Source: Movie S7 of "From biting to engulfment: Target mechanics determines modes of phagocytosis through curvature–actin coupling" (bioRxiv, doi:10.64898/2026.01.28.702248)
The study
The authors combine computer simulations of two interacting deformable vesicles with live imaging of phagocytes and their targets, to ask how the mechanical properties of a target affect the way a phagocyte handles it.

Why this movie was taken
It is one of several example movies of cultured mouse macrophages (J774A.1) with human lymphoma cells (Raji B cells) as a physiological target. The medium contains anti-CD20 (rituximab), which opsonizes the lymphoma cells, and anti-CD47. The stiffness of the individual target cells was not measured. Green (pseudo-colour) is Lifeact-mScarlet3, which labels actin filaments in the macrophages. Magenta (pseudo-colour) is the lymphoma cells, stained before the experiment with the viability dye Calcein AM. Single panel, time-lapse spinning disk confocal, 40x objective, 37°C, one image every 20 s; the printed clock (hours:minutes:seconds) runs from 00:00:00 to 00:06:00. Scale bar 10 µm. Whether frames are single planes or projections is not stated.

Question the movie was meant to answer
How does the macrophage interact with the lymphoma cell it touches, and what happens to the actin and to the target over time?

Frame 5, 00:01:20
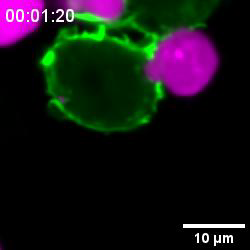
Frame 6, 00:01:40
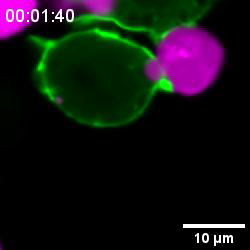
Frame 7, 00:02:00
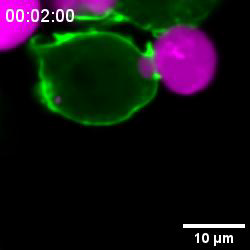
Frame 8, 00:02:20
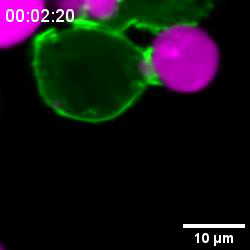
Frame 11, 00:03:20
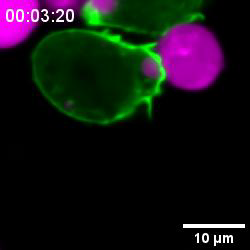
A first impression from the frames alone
The bite may take two attempts: the lobe is drawn in, partly expelled, then overtaken by a forward surge of the macrophage. Seen: at 00:01:40-00:02:00 the lobe sits inside the macrophage's rounded outline. At 00:02:20-00:03:00 it is dimmer and lies in front of that outline, between two actin plugs, and at 00:03:00 a faint cortex line runs behind it. Within one interval, by 00:03:20, the actin front lies beyond the bead, which is inside the cell. Inference: a first pinch failed or relaxed. The final capture then came from pseudopods passing over an already formed lobe, with little further pulling of target material. The notes describe plugs and later scission but not this reversal. A lobe moving through the focal plane could mimic it.

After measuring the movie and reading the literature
Macrophage body backs off during one bite
In the one filmed bite of a lymphoma cell, the macrophage's body moves about 3 µm away and mostly comes back within two minutes, while the half-bitten lobe is not seen to shrink back into its cell before it is cut off.

Limits first: this is one bite (1 of 1), in one optical view, and the z-stack needed to rule out a change of section does not exist in the file. Five other movies show no second case.

The first reader saw a bitten lobe of a lymphoma cell lie inside the macrophage, then in front of it, then inside again. That sequence is in the pixels. With an ellipse through the macrophage cortex, most of the lobe is inside at 1:40-2:00, essentially none in 4 of 4 frames from 2:20 to 3:20, and almost all by 4:00, whichever of twelve fit settings is used. The gap between rounded body and target opens from 0.2 to 3.8 µm and falls to 1.1 µm by 3:40. It then stays between 1.1 and 2.2 µm, so the return is partial.

The reader proposed that a first pinch failed and the lobe was partly expelled. Expulsion is not supported. In 4 of 4 outside frames the lobe reaches further from the target (2.2-3.2 µm) than before (1.7-1.8 µm), and actin flanks it. It does shorten by 0.5 µm and lose a quarter of its area after 2:40, near the fit error for length.

A relaxed first pinch is harder to dismiss. Actin across the neck is 113 at 2:20 and 61 at 2:40, while the neck widens from 2.5 to 3.4 µm. The lobe is also dimmest at 2:20, so focus could produce this.

The final closure is clearer. At 3:20 actin across the neck jumps from 76 to 187 while the body is still 2.8 µm away; at 3:40 the magenta link is gone and the gap is 1.1 µm. The actin front therefore passes the lobe, as the reader said, before most of the body follows.

My preferred account (inference, about 0.5) is that the macrophage body recoils while its cup holds on. A change of section (0.30) and two closure attempts (0.15) remain open. Cause of the recoil and the cutting mechanism are untested. The simulated bite ends with a cup on a stalk (by eye), a similar shape that does not return.

Fig. 7F prints the 2, 3 and 4 min frames, labelled only 'Pinch' and 'Bite'; the text passages and the Methods read do not discuss the excursion. Retreat and retry before severing is already described in Dictyostelium on budded yeast, and partial-eating attempts in macrophages on soft beads. What is left is a small, single-event addition.

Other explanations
(1) Change of optical section through a tilted neck; about 0.30. For: dimming at frame 8 (0.50) and frames 12-13 (0.57-0.59), area changes, unstated section type. Against: steady target edge sharpness in frames 6-13 and similar ellipse axes. Cannot be excluded: no z-stack.
(2) Two closure attempts, the first relaxing (the first reader's reading, without expulsion); about 0.15. For: actin across the neck 113 at frame 8 falls to 61 at frame 9, neck width 2.5 to 3.4 µm, neck Calcein 0.48 to 0.61. Against: frame 8 is confounded by dimming, it is one frame, and the lobe is longer, not shorter, than at frames 6-7. Expulsion toward the target: below 0.05, included here.
(3) Bleb or uropod made by the lymphoma cell and then held; about 0.05. For: a small far-side bump at frame 12; reversible uropods in rituximab-coated B cells. Against: the lobe forms at the contact between actin plugs.

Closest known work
Nearest: PMC3022777 (opened, passages), Dictyostelium on budded yeast. Actin gathers at the neck; uptake stalls; the cup can retract to the neck and extend again; severing succeeds on a later attempt. Same: retreat before severing at a neck. Differs: pre-existing neck, amoeba, rim retracts. Left as new: in one macrophage-lymphoma bite the rounded body, not the lobe, moves away while the lobe stays drawn out.
PMC8585483 (opened, passages): macrophages on soft beads, partial-eating attempts about 14%, popping about 24%, including sudden completion. Differs: beads cannot be severed.
PMC12716991 (opened, passages): macrophage extends filopodia at a GUV, quickly retracts, then takes small bites; no lobe tracking in passages read.
PMC3022012 (opened, passages): RAW macrophages biting rituximab-coated Ramos B cells; submicron bites, reversible uropods.
Not opened: PMC13117700 (microneedles, search text), PMC5524646 (amoebic tunnels, search text).

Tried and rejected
Rejected: lobe driven back past its frame 6-7 length (0 of 4 outside frames); an earlier complete scission (magenta link present in frames 6-11); duplicate frames and general blur; saturation of the lobe. Withdrawn from my first draft: that the lobe 'never retreats' (it shortens 0.5 µm after frame 9, near error), and that the returning body itself takes the lobe in (actin closure at frame 11 comes first). Not settled: 'little further pulling', since the tip is 2.6-2.9 µm in frames 10-12 and 3.87 µm at frame 13, after the link is lost. Discarded segmentations: checks.

